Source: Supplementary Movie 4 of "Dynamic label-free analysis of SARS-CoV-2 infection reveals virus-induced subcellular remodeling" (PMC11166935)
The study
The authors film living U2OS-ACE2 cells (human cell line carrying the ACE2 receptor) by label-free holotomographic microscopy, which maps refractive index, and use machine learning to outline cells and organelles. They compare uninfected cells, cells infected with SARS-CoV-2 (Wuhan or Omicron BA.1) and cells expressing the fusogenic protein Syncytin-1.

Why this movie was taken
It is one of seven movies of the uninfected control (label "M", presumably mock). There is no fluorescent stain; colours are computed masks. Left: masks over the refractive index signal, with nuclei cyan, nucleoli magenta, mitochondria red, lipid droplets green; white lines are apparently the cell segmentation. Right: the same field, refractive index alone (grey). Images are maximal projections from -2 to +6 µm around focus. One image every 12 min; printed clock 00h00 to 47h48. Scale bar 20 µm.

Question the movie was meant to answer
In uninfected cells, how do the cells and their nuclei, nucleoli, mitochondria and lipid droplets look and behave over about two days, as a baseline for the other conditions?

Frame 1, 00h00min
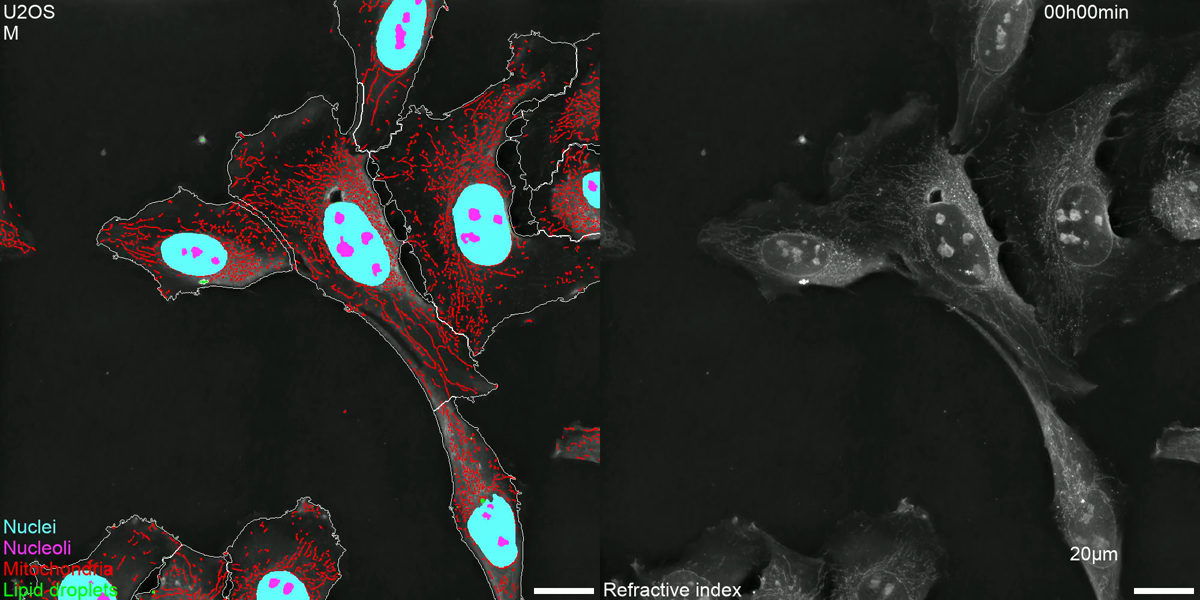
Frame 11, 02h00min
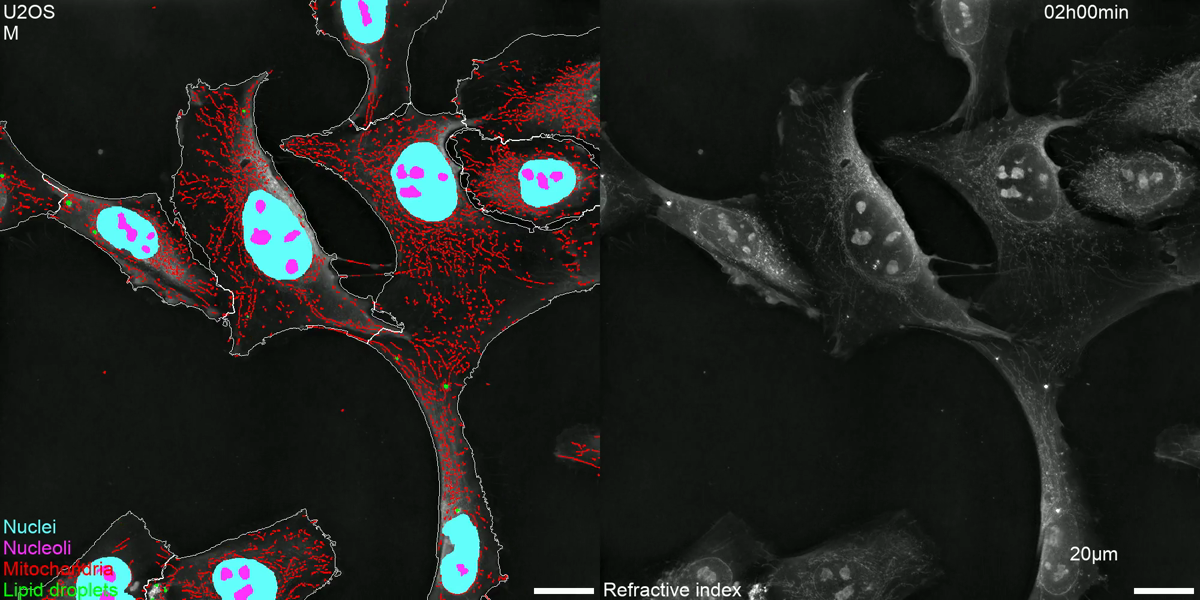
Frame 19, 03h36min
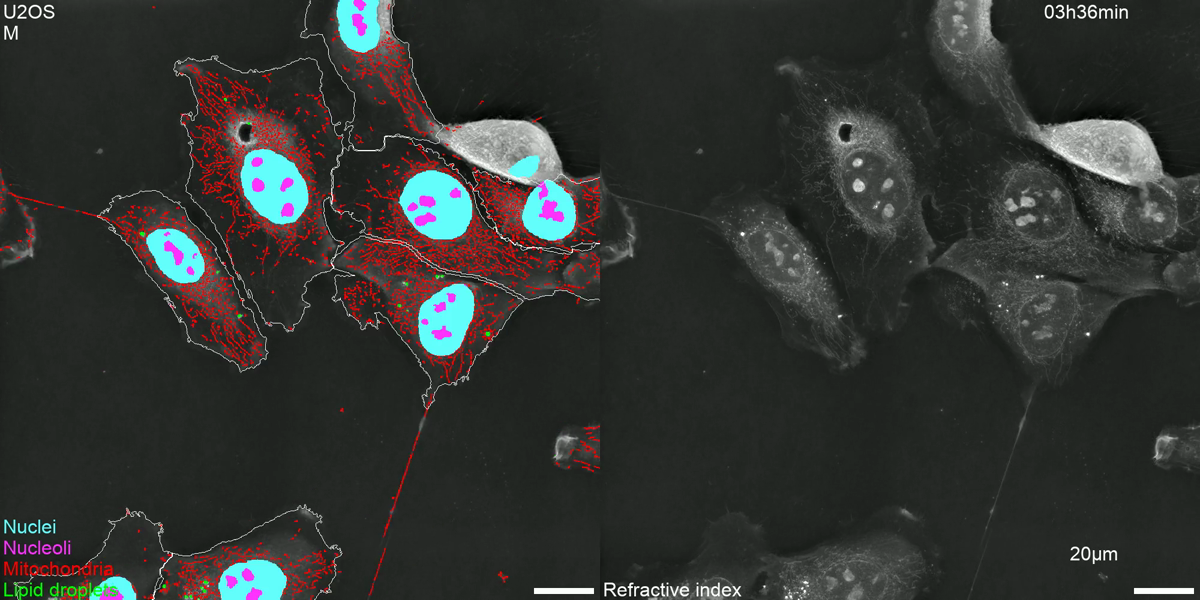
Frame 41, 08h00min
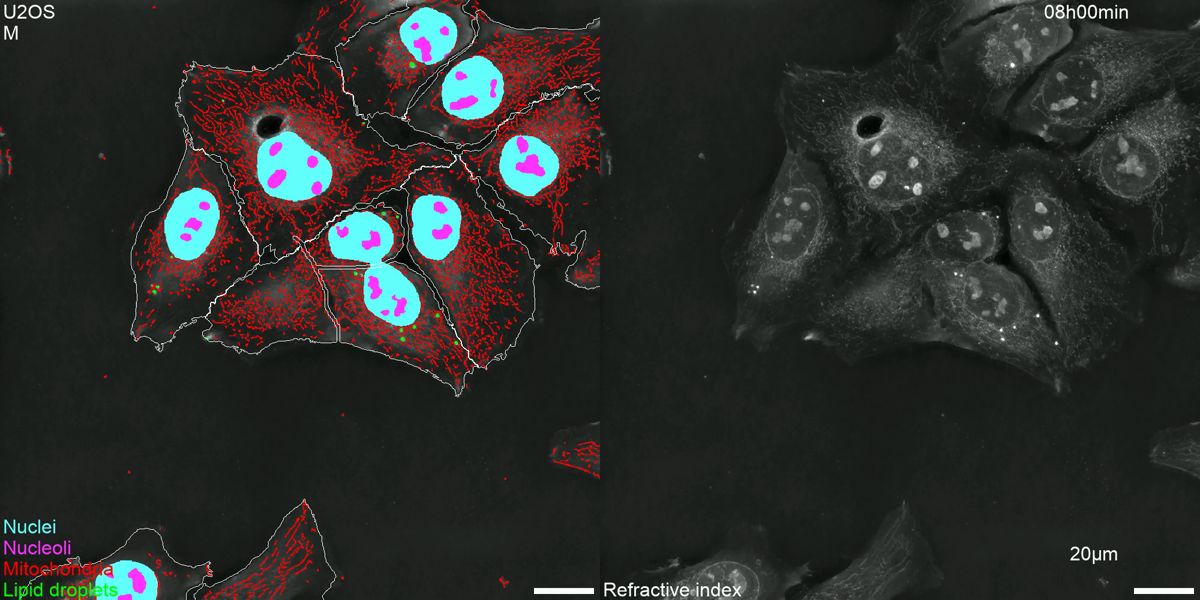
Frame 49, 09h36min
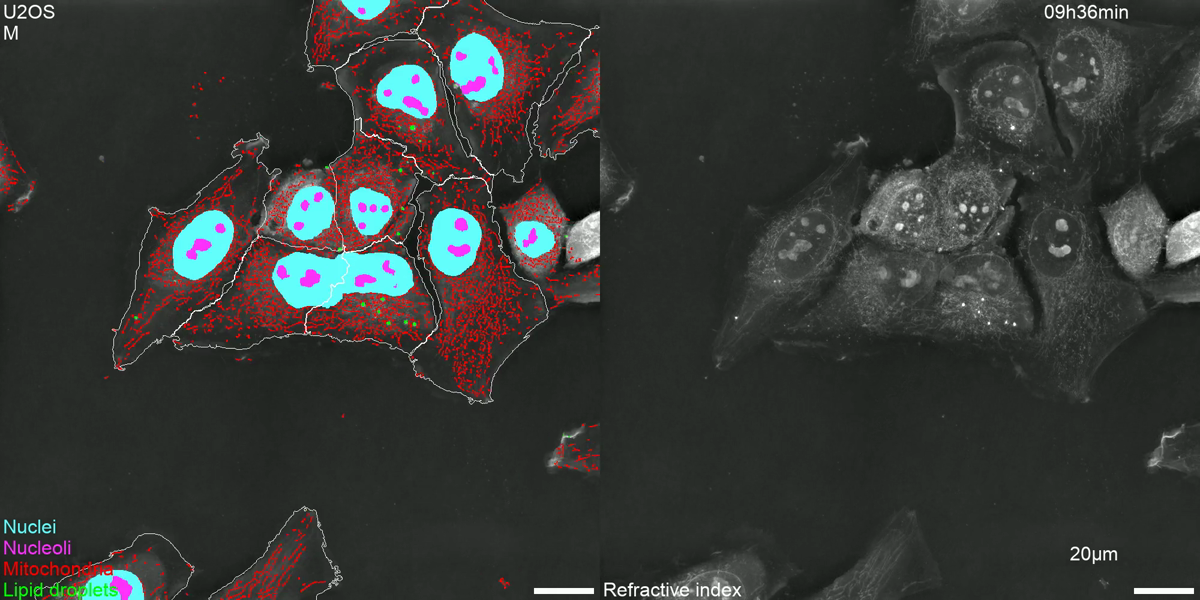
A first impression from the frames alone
Large fluid-like vacuoles persist for many hours and pass through divisions. Seen: several uninfected cells carry one or two sharp, dark, round pockets close to the nucleus. The original central cell's pocket can be followed into one daughter at 08h48 and again at 26h48, and the left-edge cell's two pockets go one to each daughter at 46h00. Some pockets sit in a halo of dense granular cytoplasm (clear at 35, 130, 191 and 239). Established: endosomes, lysosomes and macropinosomes can fuse and swell, and usually cluster near the centrosome. Inference: this is a stable, heritable endolysosomal state of a subset of cells, not acute stress. It matters here because a virus entering through endosomes would meet different compartments in different cells, and vacuoles in infected cells could be wrongly blamed on infection.

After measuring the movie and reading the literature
Fluid pockets survive some divisions, vanish in another
In one film of uninfected human cells, watery pockets beside the nucleus swelled and shrank over hours and passed to a daughter in three of four divisions, but vanished in the fourth and appeared afresh in other cells, so they do not look like a stable inherited state.

Some uninfected U2OS-ACE2 cells carry round, medium-like pockets beside the nucleus. The first reader saw them correctly, but the claim of a stable inherited state came out against: in one of four followed divisions no pocket is recovered, and at least three cells gain a pocket where none was seen. What the pockets are made of cannot be tested here.

The pocket of the original central cell was measured in every frame until mitosis. Its diameter goes 4.5, 2.4, 7.4, 3.5 and 9.1 um over 7.6 hours, with a granular body at one side while it swells. At division it lies in one half of the cell and ends in the left daughter; no continuous pocket is found in the sister. It stays near 3 um for hours, reaches 6.2 um, then passes whole to one daughter again. The left-edge cell enters mitosis with two pockets and each daughter receives one. The lower-right cell is the exception: a pocket appears at about 23 h, is detected in 23 of 23 frames before mitosis, and afterwards only scattered, untracked hits occur (9 of 30 frames) for over six hours. Two further cells gain pockets at about 26 h. Four divisions give no rate.

Holes through the cell are unlikely. In rounded mitotic cells the pockets become grey spots within bright cytoplasm and then follow a daughter; small pockets look less dark than large ones. Both fit an enclosed vacuole in a maximum projection (inference). Similar holes in fixed infected cells are dark in fluorescence too. The bright halo grows with the pocket, but compressed cytoplasm cannot be told from reconstruction overshoot.

Pockets were visible in all five other movies opened, two of them uninfected controls. In Wuhan Movie 8 one is present at time zero, which supports the caution against blaming infection by sight alone. The tracker missed visible cases, so frequencies were not compared. In control Movie 5 many small vacuoles appear in two neighbouring cells and mostly clear within hours; a stress response is therefore not excluded.

The paper pictures such pockets but plots only nucleoli, droplets and mitochondria, and text searches found no mention. The nearest paper opened follows drug-induced, dense endocytic structures, not pale vacuoles. Swollen endolysosomes or macropinosomes remain the likeliest origin, by analogy only. Movie 20's caption says uninfected; its label and Fig. 7A say Wuhan.

Verdict: real pockets, carried through three of four divisions in one movie; stability and heritability are not supported, and cause is untested.

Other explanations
(a) Holes through the cell or surface dimples: 0.05. For: large interphase pockets are as dark as bare background through the projected depth. Against: they persist through rounding and reach a daughter in 3 divisions.
(b) Reconstruction artefact: 0.02 for the pocket (also dark in fluorescence). For the bright halo the question is open: it scales with pocket size (+0.91), which fits compressed cytoplasm and equally fits deconvolution overshoot.
(c) Stress, imaging or culture response: 0.3 as a contributor, so the reader's 'not acute stress' is untested. For: in control Movie 5 many small vacuoles appear in two neighbouring cells at f94-100 and largely clear by f126-142. Against: all 4 divisions of pocket-bearing cells were completed.
(d) Phagosome, autolysosome or entotic vacuole with cargo: 0.2, overlapping with the main explanation; granular body in one pocket.
(e) Loss and re-formation rather than carriage: 0.05 for the three divisions where the pocket is seen in mitosis. For the 0:0 division, a remnant below resolution cannot be excluded.

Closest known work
Opened (passages): PMC6922317, holotomography of living mammalian cells. Same: label-free index imaging over time, including through division of embryonic stem cells and endocytic structures. Differs: its endocytic structures are drug-induced (U18666A), lipid-rich and high-index in HeLa; the passages returned for vacuol, endocytic, low refractive, macropino and daughter describe no low-index vacuole followed to daughters. Abstracts only: PMC8909281, U2OS lysosomes differ in size and pH between mitosis and interphase; PMC8610251, lysosome coalescence and enlargement on PIKfyve inhibition; PMC4329815 and PMC8261248, constitutive macropinocytosis and vacuolation when its trafficking is disturbed; PMC4586482, yeast makes a new vacuole when inheritance fails. What is left as new: the single-pocket size record and the 1:0, 1:0, 1:1, 0:0 partition in untreated cells. Nine literature searches; not exhaustive.

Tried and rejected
'Stable heritable state': rejected by the 0:0 division, new formation and size changes. Endolysosomal identity, fluid-phase uptake, PIKfyve, 3D volume: cannot be tested in these projections. Comparison of frequency between conditions: rejected, because the tracker returned 0 and 1 moving tracks in control Movies 1 and 5 where pockets are visible; its 10 and 9 tracks in Movies 8 and 17 are therefore not compared. The same detector gives scattered false hits in pocket-free areas (9/30 and 8/17 frames) and missed the visible pocket in 3/17 frames of the left daughter. An earlier version returned no output. Stationary spots at image edges and scale-bar area were discarded. Pockets in the upper-middle cell after about f150 were not verified as the central lineage. The halo was not resolved between biology and reconstruction.

